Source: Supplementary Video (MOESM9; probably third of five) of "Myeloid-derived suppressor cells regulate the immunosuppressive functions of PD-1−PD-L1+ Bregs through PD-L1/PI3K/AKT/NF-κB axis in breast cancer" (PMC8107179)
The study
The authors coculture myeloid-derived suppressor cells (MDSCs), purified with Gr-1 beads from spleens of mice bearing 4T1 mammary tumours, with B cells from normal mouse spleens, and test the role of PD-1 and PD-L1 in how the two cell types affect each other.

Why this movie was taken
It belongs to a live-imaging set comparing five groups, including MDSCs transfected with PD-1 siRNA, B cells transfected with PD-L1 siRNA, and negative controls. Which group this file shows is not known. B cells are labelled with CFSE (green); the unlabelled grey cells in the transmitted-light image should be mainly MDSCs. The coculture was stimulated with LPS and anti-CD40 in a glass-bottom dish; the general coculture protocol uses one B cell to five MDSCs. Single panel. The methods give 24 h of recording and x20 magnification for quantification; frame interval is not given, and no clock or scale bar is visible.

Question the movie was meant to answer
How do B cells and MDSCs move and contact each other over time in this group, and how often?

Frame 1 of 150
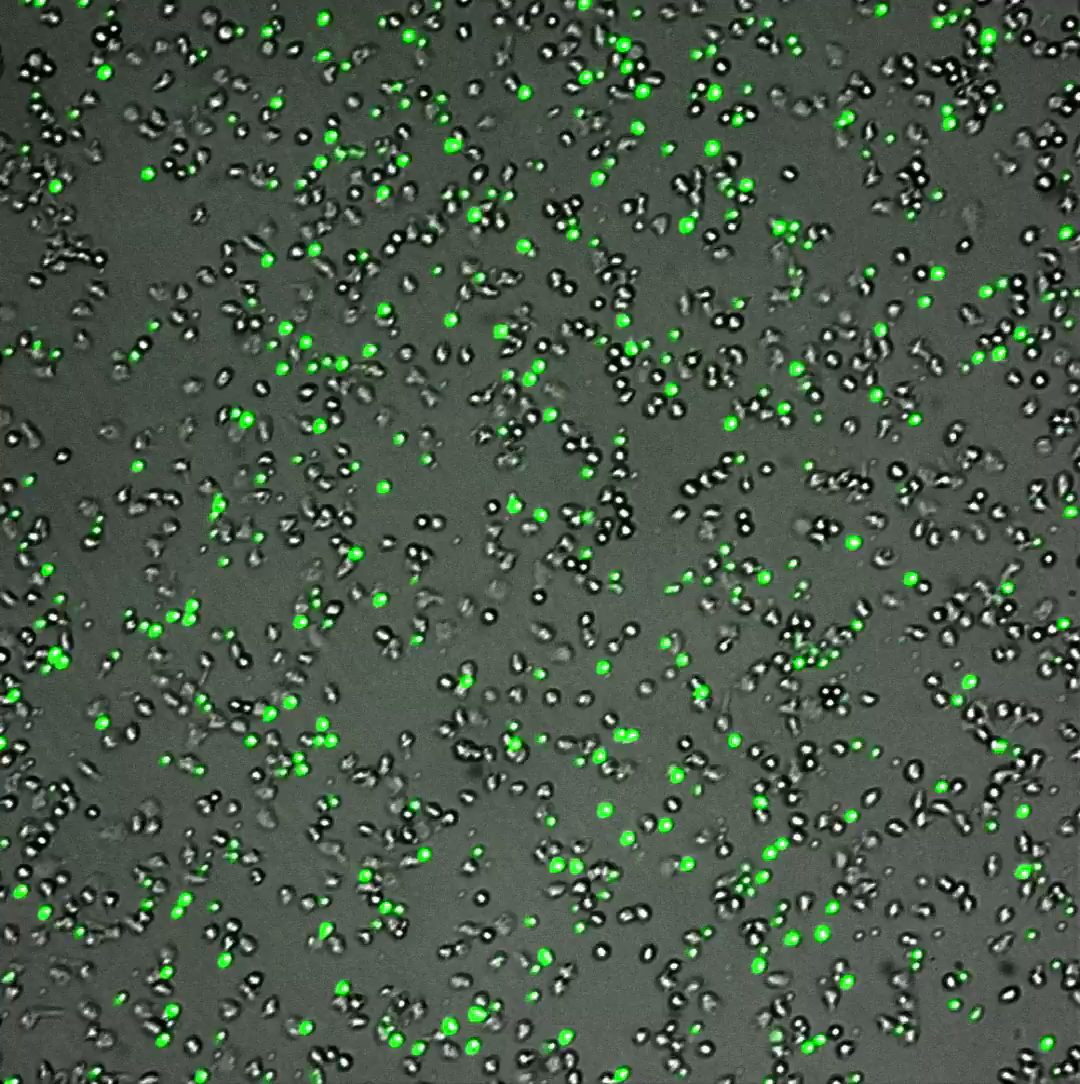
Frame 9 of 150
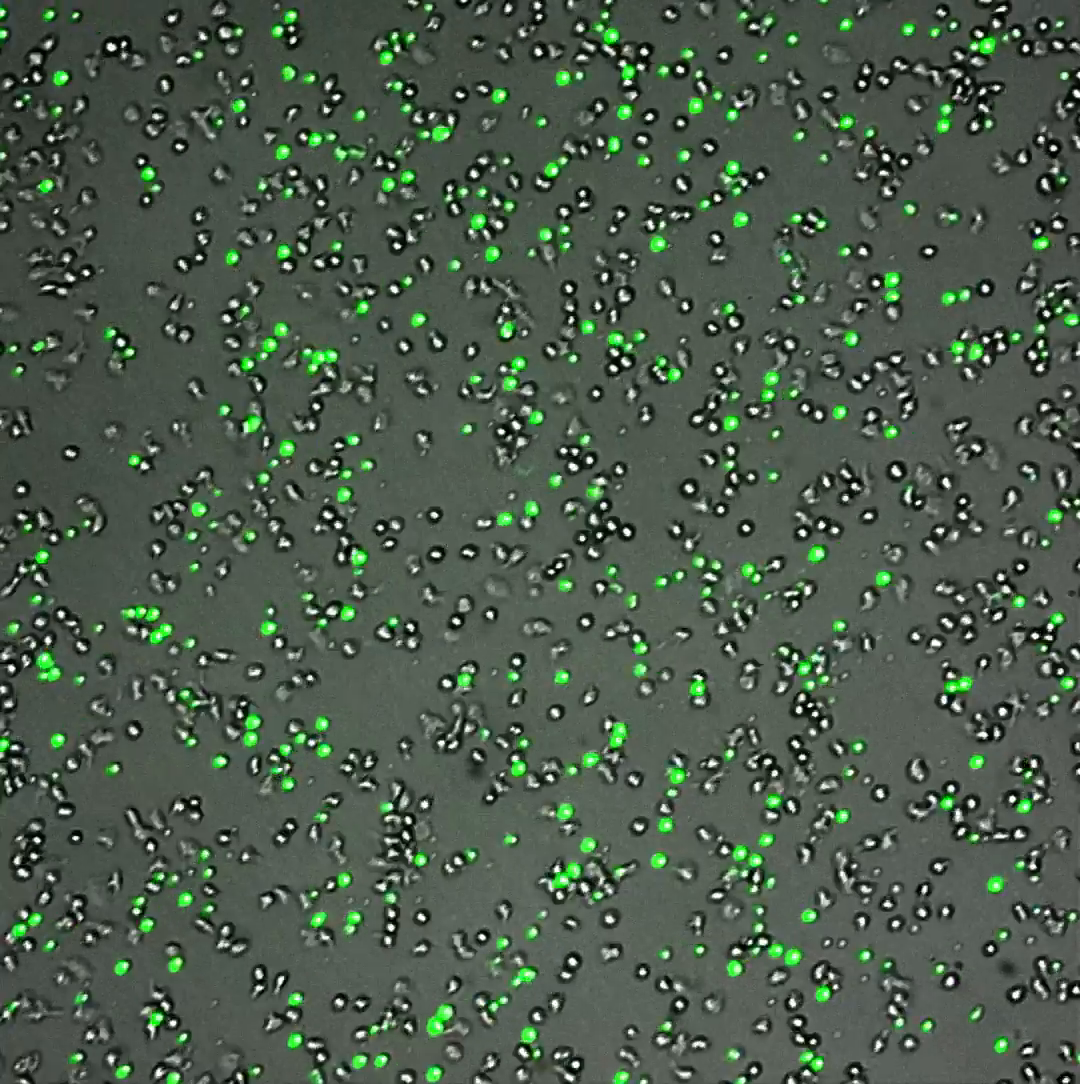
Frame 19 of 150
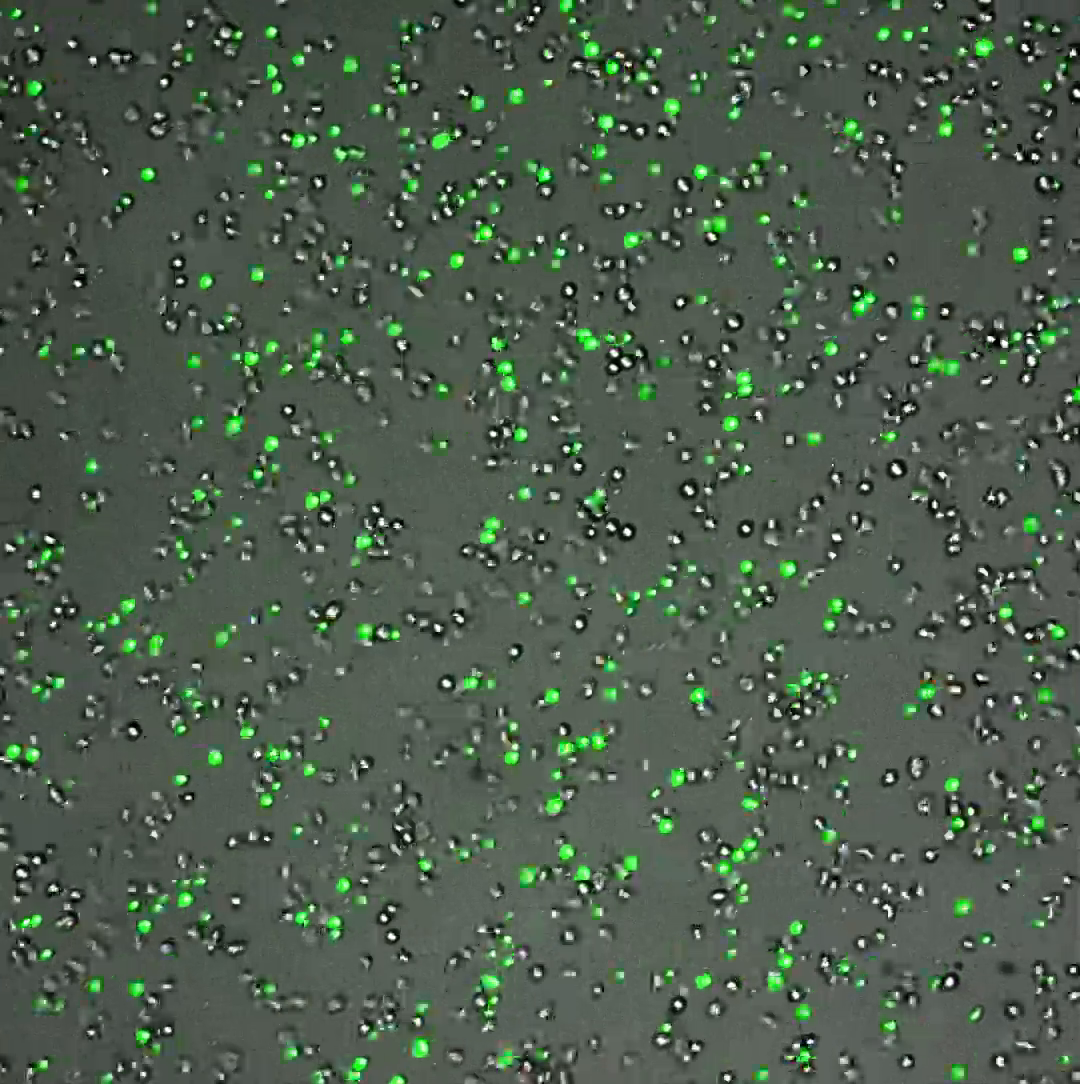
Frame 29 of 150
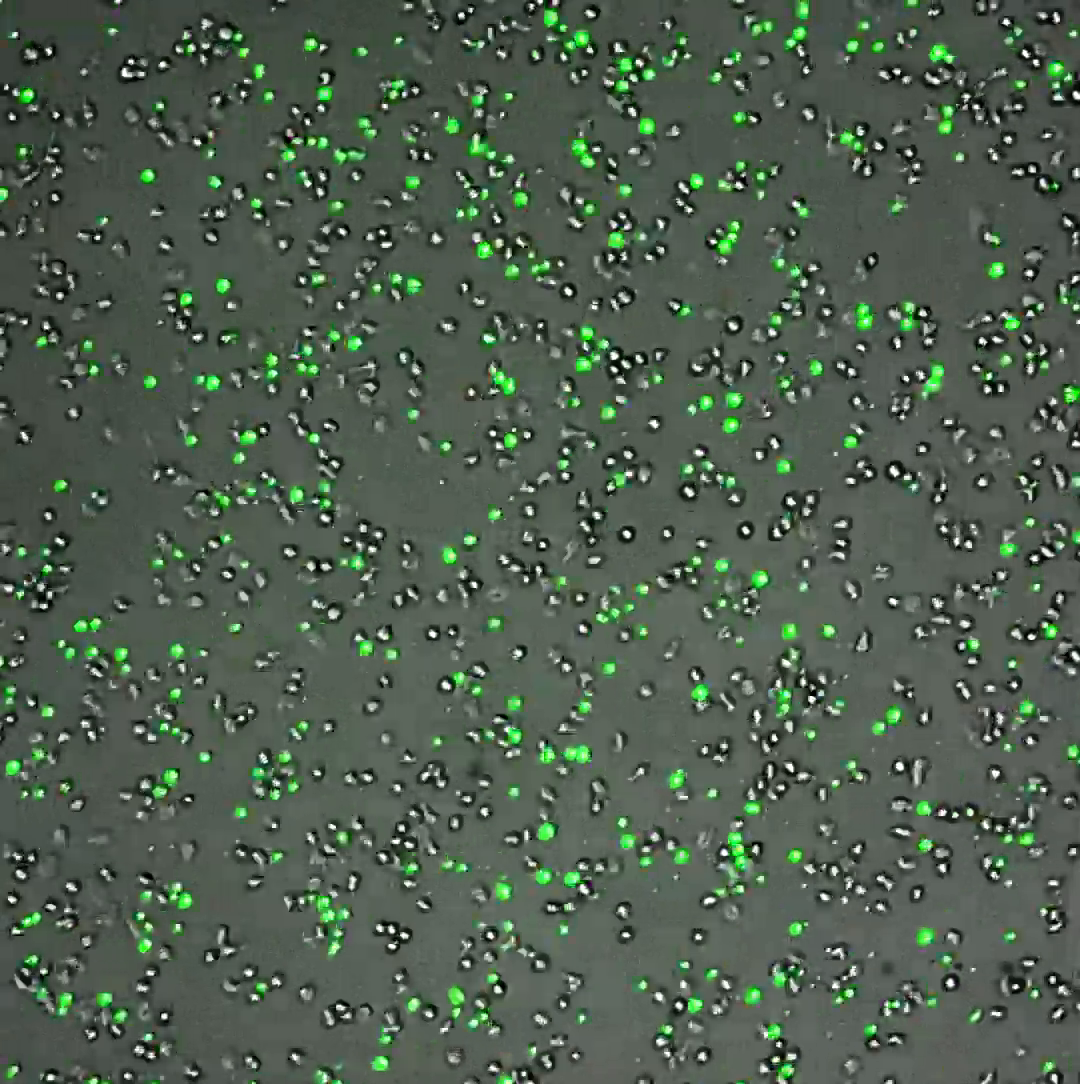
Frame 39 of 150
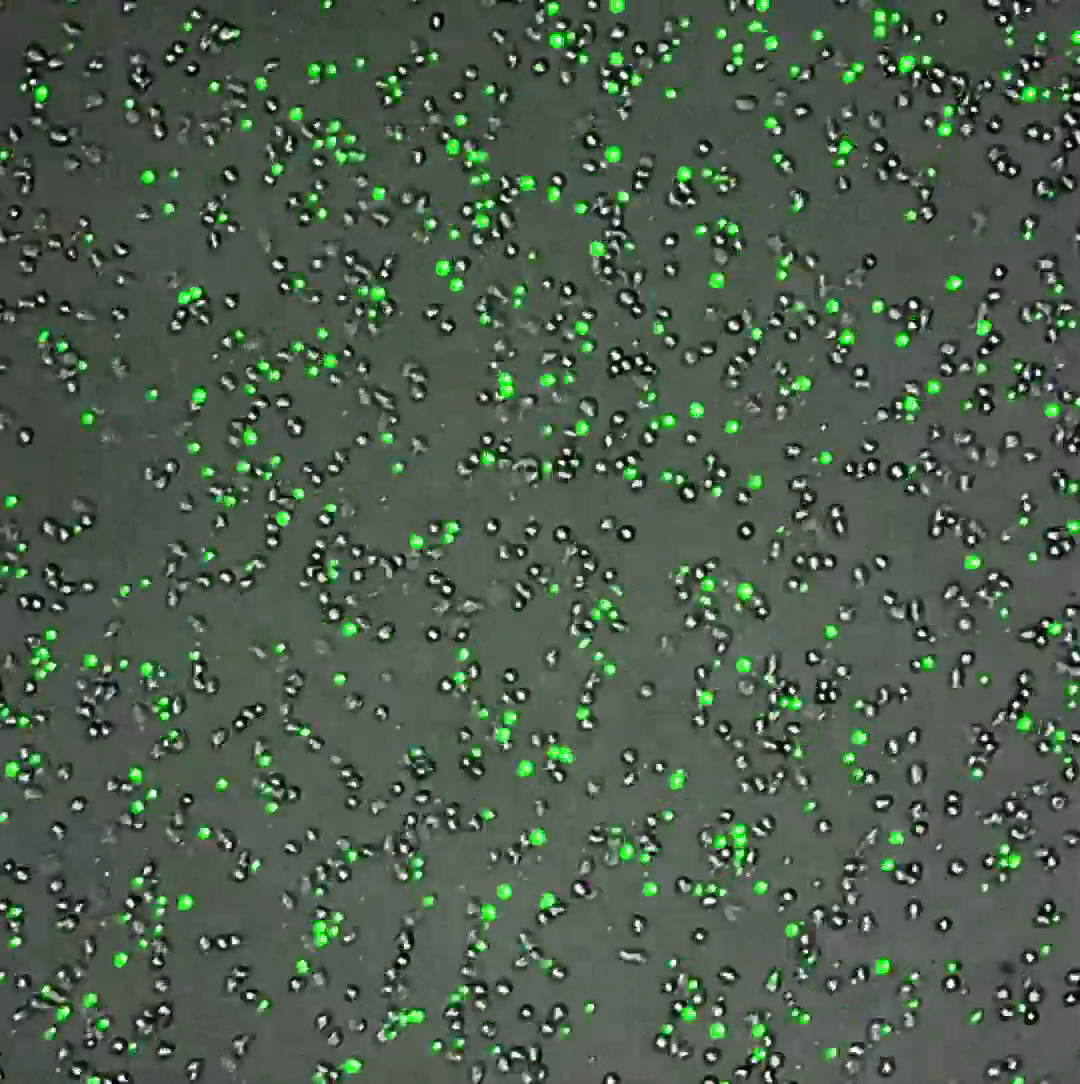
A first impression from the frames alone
Drift is specific to one cell type and persists, with a moving and a non-moving class of B cells. Many B cells shift together left and soon downward throughout the movie, while unlabelled cells at the same places stay or scatter. Stage motion therefore cannot explain the drift. The notes count about 37% of matched isolated B cells following it against about 4% of unlabelled cells, and the B cells that move cover about 1.4 body lengths. B cells thus also differ among themselves: some hold still for many images. Loose attachment in a weak current or on a tilt is the simplest reading. If the recording really spans 24 h, the displacement per image would be very slow for free rolling, which favours stick-slip release or slow biased crawling. This matters because contact counts would then report attachment and flow as much as PD-1/PD-L1.

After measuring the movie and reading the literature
Loosely attached B cells drift through the dish
In this dish about a third to two fifths of the labelled B cells slide the same way at each image while most unlabelled cells do not, but a few unlabelled cells share the slide and many do in a sister movie, which fits weak attachment in a slow current or on a tilt better than B cells choosing a direction, although neither force nor attachment was measured.

The cause of this drift is untested: beads, fixed cells or a levelled dish were not filmed. What is seen is solid. The file has 150 frames but only 31 distinct images. In 30 of 30 steps between them green cells show a net move left and down. Displacement maps show two green groups, one in place and one moving about 15 px left and 6 px down, a little over a cell diameter, and about twice that over two images. The net excess is 0.33-0.44 per B cell, depending on the measuring window, and is even over the field and through the movie. The cell body moves with its label, and still cells in the same images exclude stage motion.

The word 'specific' must go. Unlabelled cells well away from green move the same way, at about 0.11 per cell, in 30 of 30 steps, or 25 of 30 in a looser test. In MOESM11 both cell types drift left and up, each in 94 of 95 steps, and unlabelled drifters outnumber green ones, about 130 to 47 per image. MOESM8 has weak green drift only (51 of 58 steps). MOESM7 and MOESM10 show none, though weaker drift there could be missed.

One heading within a dish, shared by two cell types and different in another dish, fits loosely attached cells in a slow current or on a tilt: about 0.8. Active biased B-cell crawling keeps about 0.15. Several results do not help the passive reading: debris hardly follows, step size varies, the two cell types co-vary weakly from step to step, and MOESM8 lacks unlabelled drift.

Still and moving states of B cells have memory from one image to the next: 0.38 still again against 0.07 here, 0.75 against 0.06 in MOESM11. Lifelong classes were not tracked. In this movie B cells beside three or more unlabelled neighbours drift less (0.10 against 0.38), but MOESM11 shows no such trend (0.27 against 0.26), so I do not claim that neighbours anchor B cells.

The paper counts contacts only; text, Fig. 3 and supplementary legend mention no drift. By appearance the two strongly drifting movies match the low-contact siRNA rows of Fig. 3b, but identity is inferred and there is one movie per group, so no effect on counts is shown. Loose B cells yielding to flow (PMC5741619) and drift mistaken for migration (PMC4334969) are known. This is a caution about these movies, not a new behaviour.

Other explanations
(1) Active biased B-cell migration, or crawling oriented by a weak flow, about 0.15. For: enrichment in B cells, unlabelled cells not drifting in MOESM8, debris hardly following, brighter cells drifting more (0.23 dim to 0.55 bright; partly a detection effect). Against: one heading in every tile, shared by unlabelled cells, and a different heading in MOESM11. Not excluded. (2) Stage or focus drift, <0.02: still cells in the same images; the still peak creeps only about 2 px in 4 images. (3) Channel misregistration, <0.02: body stays under label. (4) Matching artefact, <0.01: lateral and mirror controls, step-sign null 0.121 against 0.344 seen. (5) Duplicate frames explain long raw-frame pauses but not the still state, which remains among distinct images. (6) Still cells dead or stuck: not testable here.

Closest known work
Nearest: PMC5741619 (passages opened): mouse follicular B cells detach under flow (47-62% left at 30 min) while 86-94% of marginal zone B cells hold; under some conditions B cells move down flow as if passively propelled. Same: B cells differ in hold, loose ones go with flow. Differs: imposed shear, coated slides, no myeloid cells. PMC4334969 (passages opened): global drift, including fluid flow, can be mistaken for directed immune-cell migration; tissue, not a dish. PMC3880260 and PMC7349263 (passages opened): in vitro B-lineage motility; no drift in the passages read. PMC8107179: source. Left as new: only that drift unequal between the two cell types is present in these particular contact movies.

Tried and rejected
Whole-field transmitted registration as drift control: may lock on fixed background. Per-step modal displacement: unstable near the still peak. Debris as beads: too noisy, and on its face against passive drift. First scan of other movies at fixed frame lags mixed repeats; redone. Neighbour anchoring: not repeated in MOESM11, dropped as a conclusion. Green neighbours went with more drift (0.485-0.493 against 0.348), possibly double counting of pairs moving together. Checks returned nothing. No physical speed: interval and pixel size unknown.

